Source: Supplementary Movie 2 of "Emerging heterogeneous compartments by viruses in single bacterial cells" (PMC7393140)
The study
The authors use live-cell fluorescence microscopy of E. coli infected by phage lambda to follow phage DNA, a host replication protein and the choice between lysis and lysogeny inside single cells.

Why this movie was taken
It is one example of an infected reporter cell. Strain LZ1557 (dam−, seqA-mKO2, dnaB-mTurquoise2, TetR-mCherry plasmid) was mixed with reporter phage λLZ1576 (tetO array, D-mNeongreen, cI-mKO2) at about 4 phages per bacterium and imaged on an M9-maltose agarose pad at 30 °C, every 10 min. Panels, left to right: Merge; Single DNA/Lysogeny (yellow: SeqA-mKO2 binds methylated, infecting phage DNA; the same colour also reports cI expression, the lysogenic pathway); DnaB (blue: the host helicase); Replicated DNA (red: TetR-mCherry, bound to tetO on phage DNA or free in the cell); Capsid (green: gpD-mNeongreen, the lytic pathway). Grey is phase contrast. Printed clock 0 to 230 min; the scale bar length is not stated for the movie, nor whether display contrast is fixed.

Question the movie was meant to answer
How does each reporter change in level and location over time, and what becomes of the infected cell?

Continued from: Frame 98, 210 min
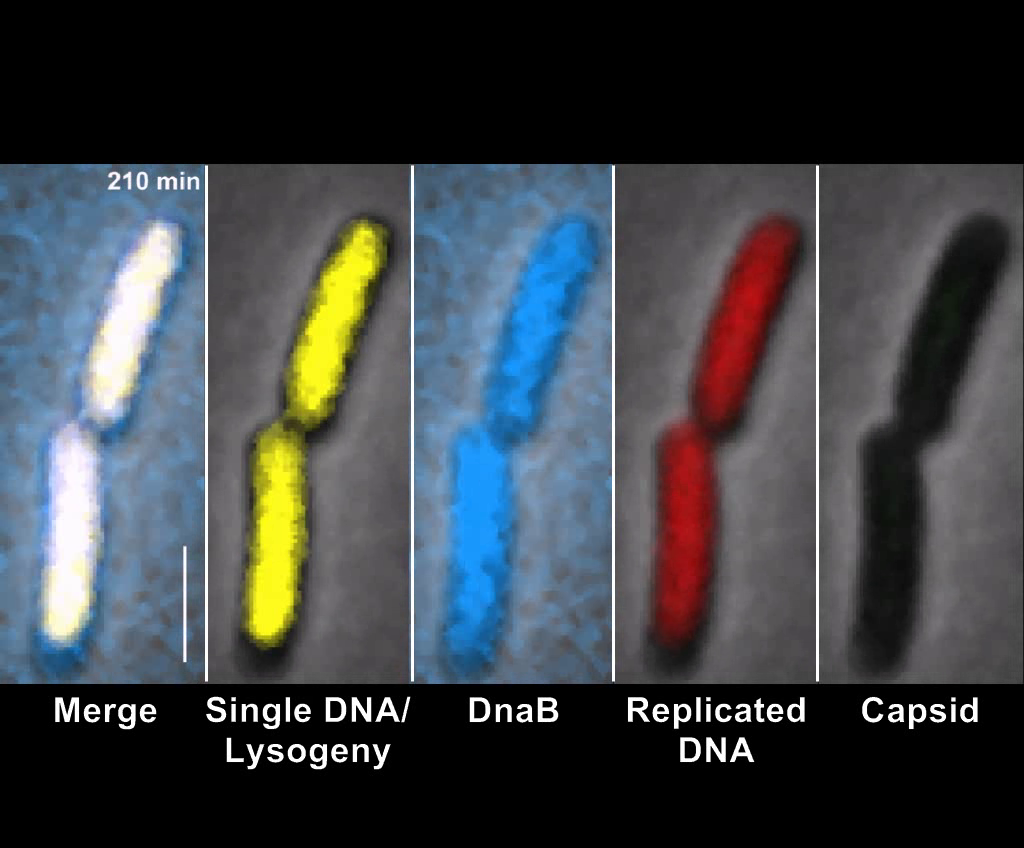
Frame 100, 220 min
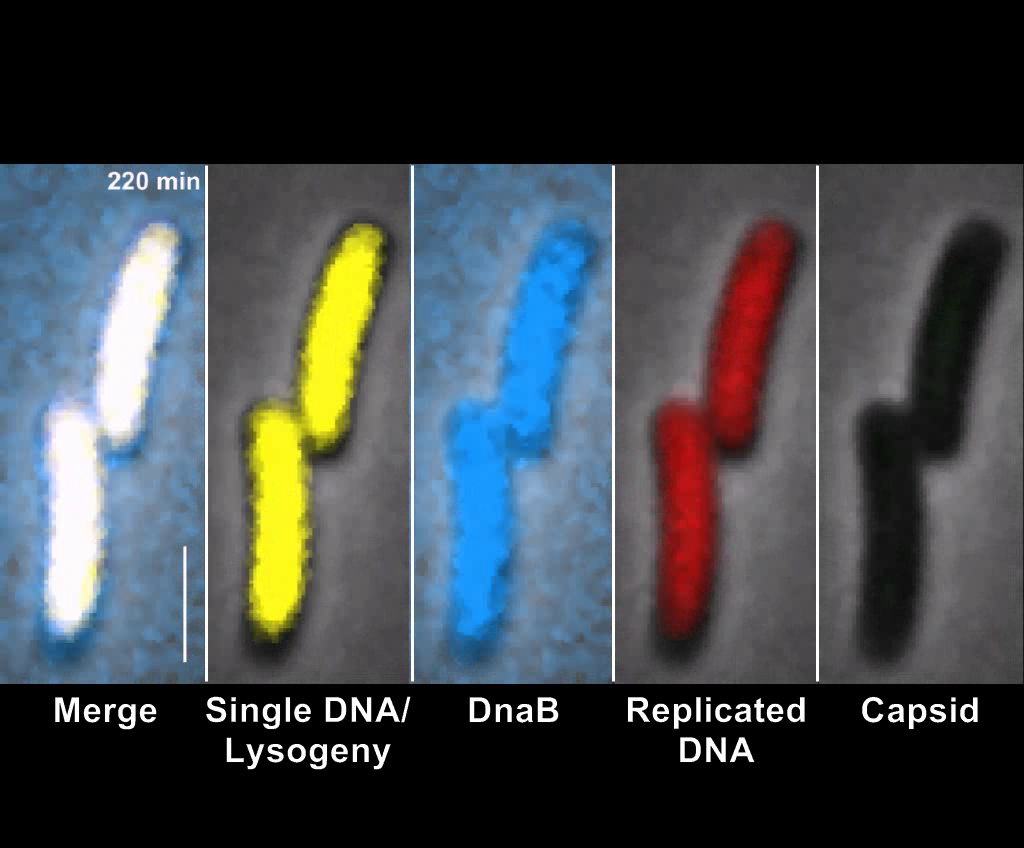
The two daughters have almost certainly finished dividing and now behave as separate lysogenic cells. Their new poles are rounded and have slid past each other until they lie side by side over about a seventh of a daughter's length, which a shared, open septum would hardly allow. Each daughter lengthens slightly, yet the outer poles have drawn closer together by about a twentieth of the pair's length, so growth alone does not account for the sliding. Probably the cut septal wall let the daughters swing and settle against each other, with growth adding to the overlap. The dark mKO2 gap I used at 210 min has partly filled with blur where the cells touch, so this geometry is the better evidence.

mKO2 now fills both daughters almost to their poles, including the previously dimmer new pole of the daughter nearer the scale bar. That suits continued cI expression in each, but saturation hides any SeqA focus, any difference between daughters and any internal pattern. TetR remains diffuse, without a phage DNA cluster, and gpD shows no clear rise, so neither daughter shows lytic development.

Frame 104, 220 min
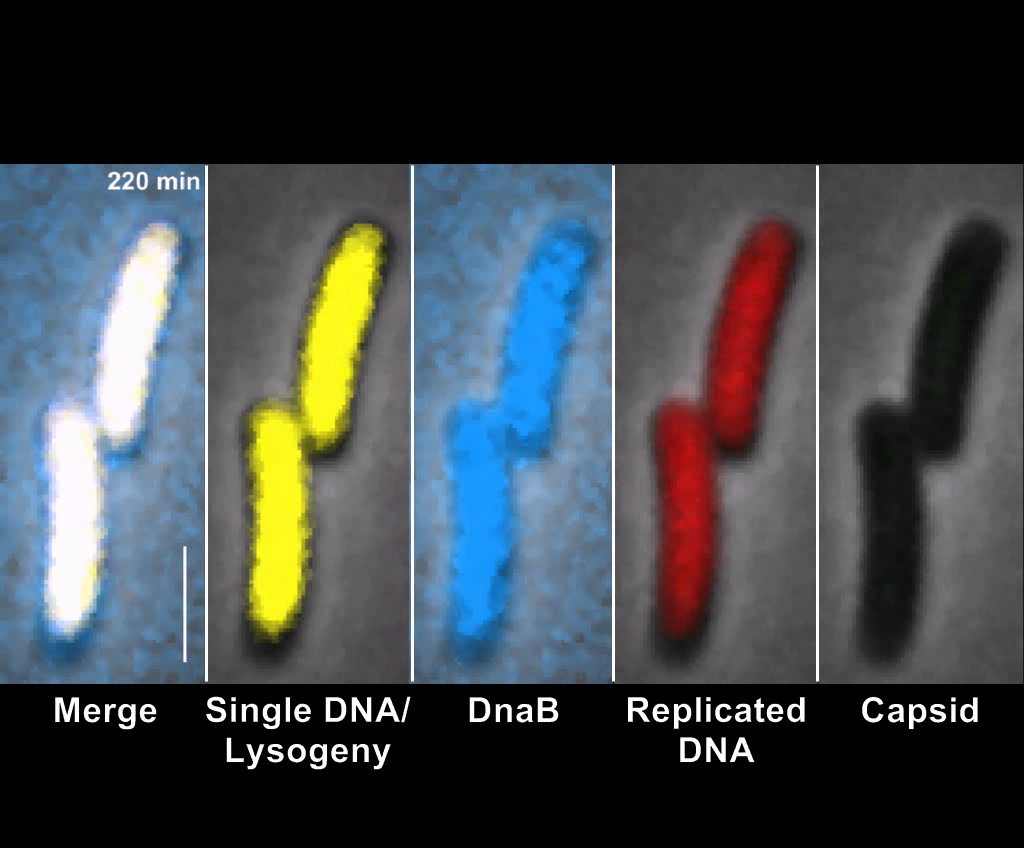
The two daughters have not advanced: the clock still reads 220 min, so this is the same time point. The mKO2 filling both cells, their side-by-side new poles, the diffuse TetR and the lack of a clear gpD rise are all unchanged, and cannot show whether cI is still being expressed or the daughters are still sliding.

The cell interiors are at the display limit, so only the unsaturated margins can report a further mKO2 rise; their brightening between 210 and 220 min suits continued expression if the display scale is fixed. The firmer evidence for lysogenic expression is the rise from 150 to 210 min without gpD. DnaB also fills much of both daughters at the display limit, so helicase foci on phage DNA or host forks could be hidden. Diffuse TetR argues against a large cluster of phage copies, but not against a few copies or an integrated prophage.

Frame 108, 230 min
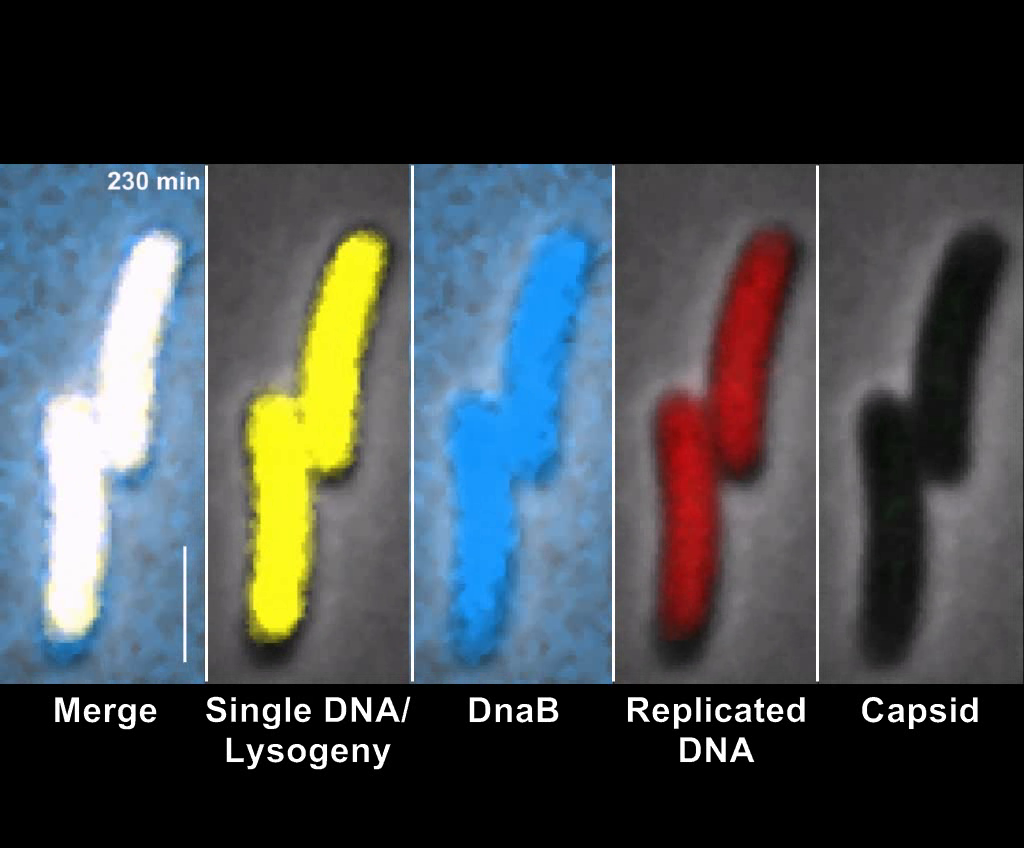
The two daughters have kept growing as separate cells with lysogenic expression, so the infected cell survived and divided rather than lysed. Each is about a twentieth longer than 10 min earlier. Their new poles have slid further past one another, doubling the overlap to nearly a third of a daughter's length, while the distance between the outer poles has shrunk only slightly. Elongation and some further settling together therefore feed the overlap, as in young E. coli microcolonies.

mKO2 now reaches the previously dimmer new pole and spreads nearer the outer poles. This widening favours further lysogenic reporter accumulation despite saturation. DnaB also fills more of each cell, but its background outside the cells rises too, as it does in uninfected cells whose mKO2 signal does not rise, so the two changes need not share a cause. SeqA foci remain hidden, leaving each daughter's phage genome number unknown.

TetR stays diffuse and gpD shows no rise. The movie therefore supports lysogenic expression in both daughters without a visible phage copy cluster, but does not show integration or lasting DnaB recruitment to phage DNA.

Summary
Lambda copies its DNA with borrowed host machinery, including DnaB, then follows either a lytic program (gpD) or a lysogenic one (cI). At 000 min this E. coli already held at least two SeqA-marked phage genomes. Through 140 min their SeqA foci moved, separated, merged or vanished between time points; two or three were usually visible. DnaB stayed patchy, with only brief overlaps with them. The cell kept growing, constricted by 070 min, and carried SeqA foci in both halves at 080 and 110 min. Diffuse mKO2 appeared in both halves by 150 min and rose strongly through 210 min, best read as cI operon expression, because diffuse SeqA falls in uninfected cells of this strain. TetR never formed a distinct cluster and gpD showed no convincing rise, whereas lytic cells in this study show both. By 220 min the daughters' new poles lay side by side, so division was almost certainly complete. At 230 min both were growing with strong mKO2: the infected cell had divided as a probable lysogen rather than lysed.

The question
Partly. Fate is fairly clear: mKO2 changes from discrete foci (000, 030, 110 min) to signal filling both halves (200, 230 min), without a clear gpD rise or lysis. The early faint haze alone would not settle it, since a lytic cell in this study gains one late, with strong gpD. SeqA foci are mobile until this signal hides them. If mKO2 is a separate protein made from the cI transcript, as in the group's earlier phages (PMC5303824), its location does not show where repressor binds. TetR stays diffuse, arguing against a large copy cluster but not a few copies; it dims mostly before 110 min, as it also does in uninfected cells, so no phage cause is needed. DnaB's level cannot be judged, because its background rises too (110, 200, 230 min), also in uninfected cells, and no lasting phage focus appears. Replication, integration and each daughter's genome number remain unresolved. One cell cannot show what decides fate.

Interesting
First, constriction lasted about 140 min (070 to 210 min) while total length roughly doubled over 230 min. Growth itself looks normal: this cell lengthened about 1.8-fold in 180 min, and an uninfected cell about 1.9-fold in 179 min without separating. Slow septation may therefore reflect slow growth or imaging stress, though weak phage Kil expression is possible, or the daughters may have sealed earlier and stayed attached. A lytic cell already constricted at 000 min never separated in 180 min. The duration is fairly certain, the cause is not. Compare uninfected and kil− infections, with a membrane dye and FtsZ reporter.

Second, both halves gained mKO2 at similar times and, away from the SeqA foci, to similar levels (180, 190 min), although one lacked a distinct focus. It may hold unmethylated or integrated DNA, or have received mKO2 through an open septum. The timing is fairly certain, the source is a guess. Combine separate-colour SeqA and cI reporters with photobleaching across the septum and attB junction PCR of progeny.

Third, the bright SeqA signal shifted from one half to the other between 110 and 130 min, and a faint SeqA spot had lain at the waist at 090 min. Phage DNA may have crossed the septum, but focal drift or SeqA rebinding is equally possible. Faster z-stacks of labelled phage DNA would distinguish these.

